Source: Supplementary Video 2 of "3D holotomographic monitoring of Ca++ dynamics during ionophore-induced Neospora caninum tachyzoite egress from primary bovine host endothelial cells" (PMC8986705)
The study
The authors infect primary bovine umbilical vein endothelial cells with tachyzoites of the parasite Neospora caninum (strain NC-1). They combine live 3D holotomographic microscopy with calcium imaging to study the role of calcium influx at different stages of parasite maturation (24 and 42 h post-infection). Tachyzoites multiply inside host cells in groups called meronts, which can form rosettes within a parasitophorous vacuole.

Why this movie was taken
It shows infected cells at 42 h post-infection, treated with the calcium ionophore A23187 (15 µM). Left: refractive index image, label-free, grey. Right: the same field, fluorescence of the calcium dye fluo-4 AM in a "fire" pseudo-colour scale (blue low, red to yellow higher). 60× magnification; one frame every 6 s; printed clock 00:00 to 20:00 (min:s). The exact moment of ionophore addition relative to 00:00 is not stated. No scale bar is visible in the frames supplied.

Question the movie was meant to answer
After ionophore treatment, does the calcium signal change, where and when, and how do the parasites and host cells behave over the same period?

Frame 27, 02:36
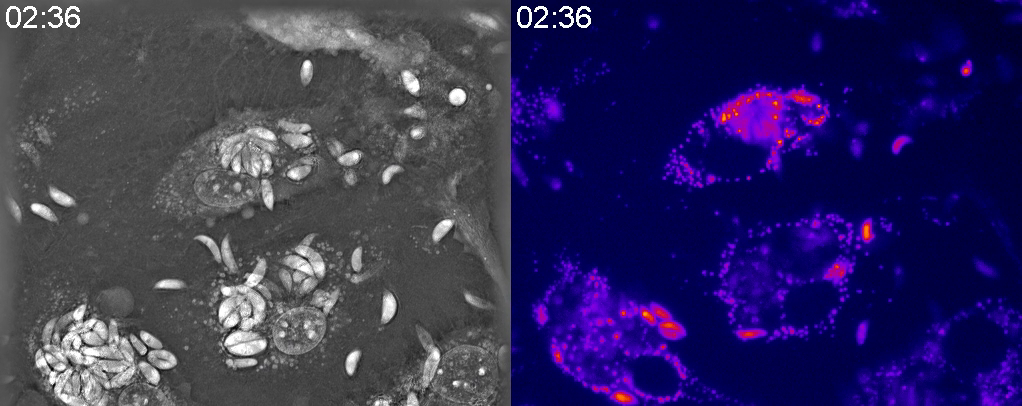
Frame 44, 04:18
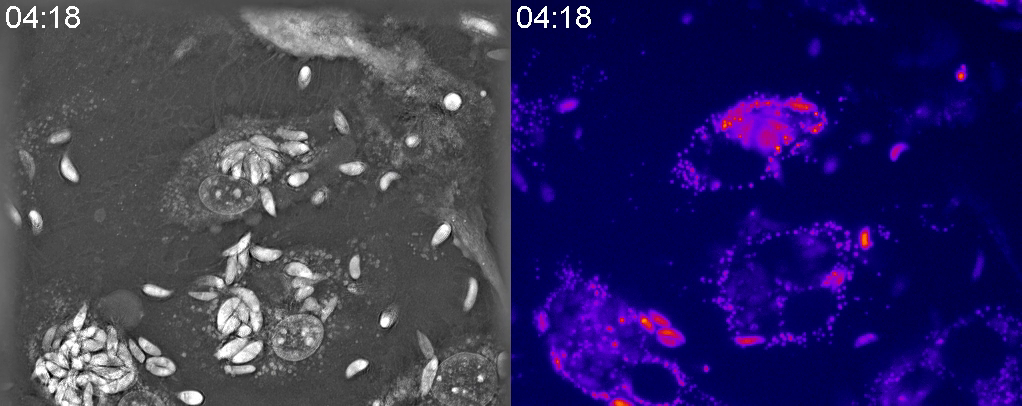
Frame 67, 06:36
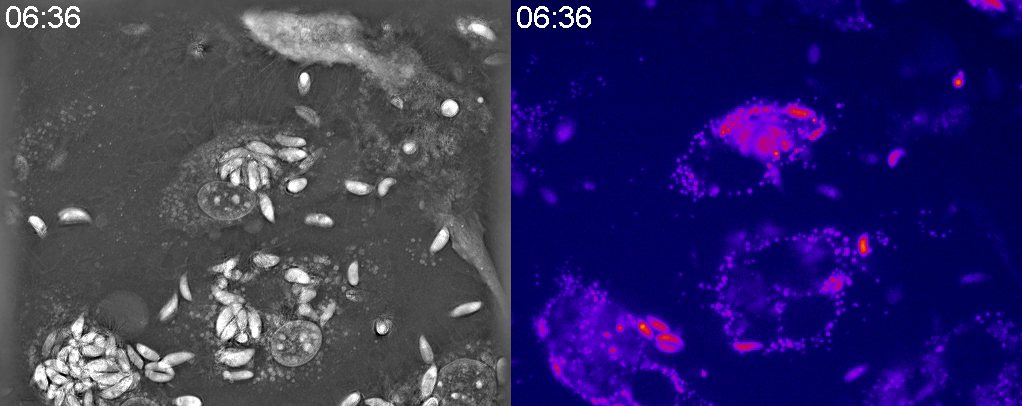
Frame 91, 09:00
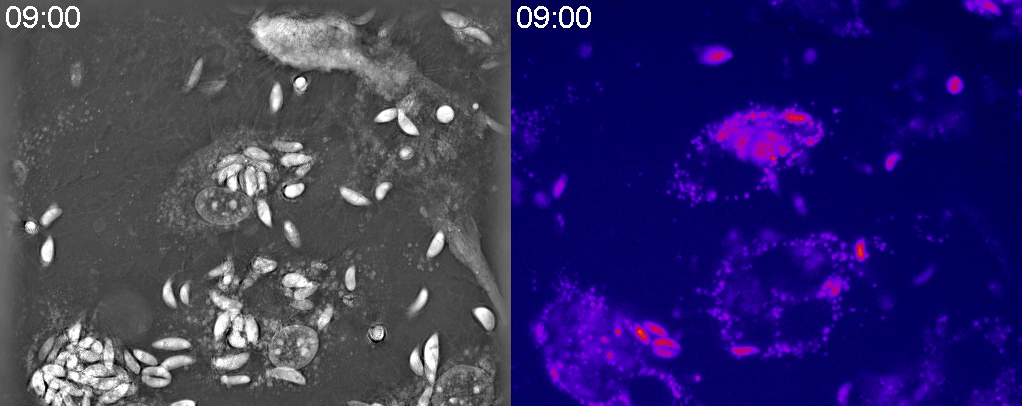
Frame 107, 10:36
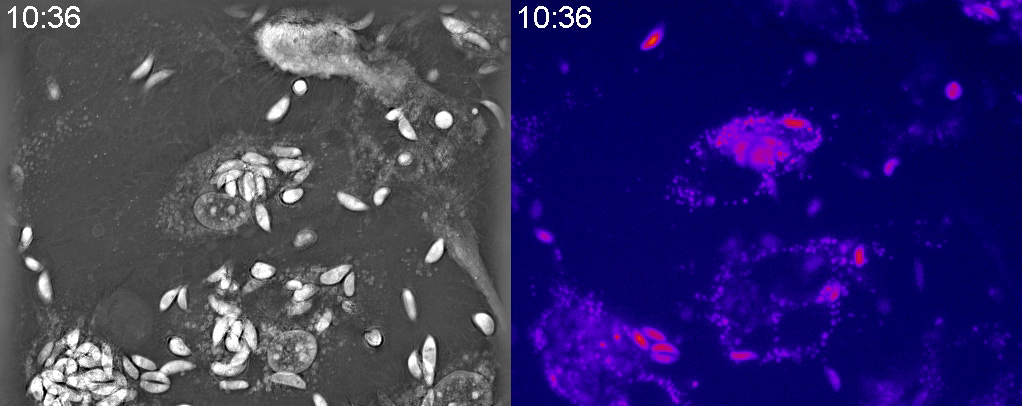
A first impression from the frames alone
Free tachyzoites lose most of their fluo-4 signal in one 6 s step, yet stay intact and keep reorienting. Seen: each parasite is among the brightest free ones, loses roughly three-quarters of its total signal between consecutive frames (as measured in my notes), and does not recover, while refractive index still outlines it. The second is bright up to 12:30 and dim by 13:06. Established: fluo-4 is trapped only while the plasma membrane is intact, and apicomplexans have strong calcium pumps. Inference: a sudden membrane breach that leaks dye but not bulk protein is likelier than calcium removal, because ionophore is still present and the loss persists. An all-or-none single-cell event would be a distinct end-point of calcium overload, hidden in population averages.

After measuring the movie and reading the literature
Two free parasites abruptly lose their calcium-dye signal
In one ionophore-treated culture, two free parasites each lost about three-quarters of their calcium-dye light between two pictures taken 6 s apart while keeping their shape. The loss is real and not a focus effect, but whether the dye leaked out or calcium fell was not tested.

Whether the dye escaped or calcium fell cannot be decided from this movie: it has no membrane-integrity marker, no calcium-insensitive dye and no untreated control. What can be decided is that the signal loss is real.

Tachyzoites loaded with fluo-4 were exposed to A23187. Two bright free parasites dimmed abruptly. Integrated signal of the first fell from 30.8k to 9.0k between frames 19 and 20, and of the second from 28.0k to 7.2k between frames 129 and 130. Neither recovered during the 24 s that could be measured; the second stayed faint by eye for about 3 min. Refractive index shows the same parasite before and after. The movie supplies its own focus control: when the second parasite earlier drifted out of focus, its spot doubled in area at constant total light, whereas at the drop the spot stayed compact and the total fell four-fold. A scan for light that vanishes without reappearing nearby found only these two events, and none at 24 h, where there are few free parasites. Of six bright parasite spots or groups measured, these two stepped; the other four faded smoothly. That is not a census.

The leak reading is favoured, at about 60%, because ionophore is present, the second parasite was brightening until the step, nothing rebounded, and the first ended about four-fold below its own level at 00:00. Evidence against it: the second parasite's refractive-index contrast did not fall (24.1k before, 26.7k after) and it was not arrested (median step 6.0 then 4.6 px). A residual of one quarter is also roughly what retained dye would give at resting calcium. The first parasite's refractive index did fall within four frames, but tilt could explain that. The second moved unusually far, about 18 px, during the step. A calcium fall with dye retained stays at about 30%.

Continued reorientation does not prove life: passive tumbling was not excluded. The trigger, be it calcium overload, light or mechanical damage, is untested.

The source paper measures host-cell regions and neither describes nor plots the event. The nearest paper I opened filmed sudden permeabilisation of single Plasmodium sporozoites under a lytic peptide, with leak proved by dye entry. Ionophore-induced death of extracellular Toxoplasma is known from plaque assays. What remains new is small: two filmed one-step losses in Neospora, in one movie.

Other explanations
1. Rapid calcium fall with dye retained, about 30%. For: RI and shape unchanged in P2; with the commonly quoted fluo-4 affinity (about 345 nM, established knowledge) 25% of maximum is near resting calcium; motion continues. Against: ionophore present, no rebound, one-frame fall, and P1 ends about 4-fold below its 00:00 level, though 00:00 is not a certain pre-drug baseline.
2. Photodamage or mechanical damage as trigger of a leak: a version of the best explanation, not separable. For: two bright, repeatedly illuminated parasites. Against photodamage as sufficient: 4 of 4 other bright spots or groups did not step.
3. Leaving the fluorescence focus, under 3%. For: P2 moved unusually far (about 18 px) in that interval. Against: compact spot, conserved total in earlier defocus, RI continuity.
4. Tracking swap, under 3%. Against: P2's neighbour is separately visible in RI before and after and nearly non-fluorescent (about 450); no bright object reappears.
5. Transporter extrusion or bleaching, about 3%: expected to be gradual, as in the other bright spots.
6. Display rescaling: excluded, surrounding cells do not change at either step.

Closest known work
PMC10974242 (opened, passages), the nearest: single Plasmodium sporozoites under a membrane-active peptide show sudden permeabilisation, with mCherry leakage, dye entry and motility stop together. Same: abrupt loss of a cytosolic fluorophore in one apicomplexan zoite. Different: peptide trigger, calcium-insensitive reporter, leak proved, motility arrest (not seen here), another genus.
PMC3510250 (opened, passages): prolonged A23187 makes extracellular Toxoplasma irreversibly lose invasion and die; about 10% plaque survival in the parental strain after 45 min at 1 uM. Same: drug and related tachyzoite. Different: population plaque readout; that paper attributes it presumably to exhausted invasion factors, not a membrane breach.
PMC8986705 (opened): the source; event not reported.
PMC12075863 (not opened, opening lines only): Neospora PKG and calcium; not mentioned there.
Left as new: only the filmed one-frame fluo-4 loss in 2 free Neospora tachyzoites under ionophore.

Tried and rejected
Focus loss, tracking swap, display rescaling and bleaching were tested and rejected.
A whole-field scan of both fluo-4 movies found no further steps; it recovered both known events but excludes the clock corner and could miss dim or crowded parasites.
Motility arrest was looked for and not found in P2; P1's post-step track is too short.
A return of P1 to its starting signal was tested and not found.
No untreated fluo-4 control movie is available, so dependence on ionophore cannot be tested. No count of all bright free parasites was achieved: the area-based census was contaminated by host cells.
An early P1 track followed the wrong object and was discarded; one script failed and was rerun.

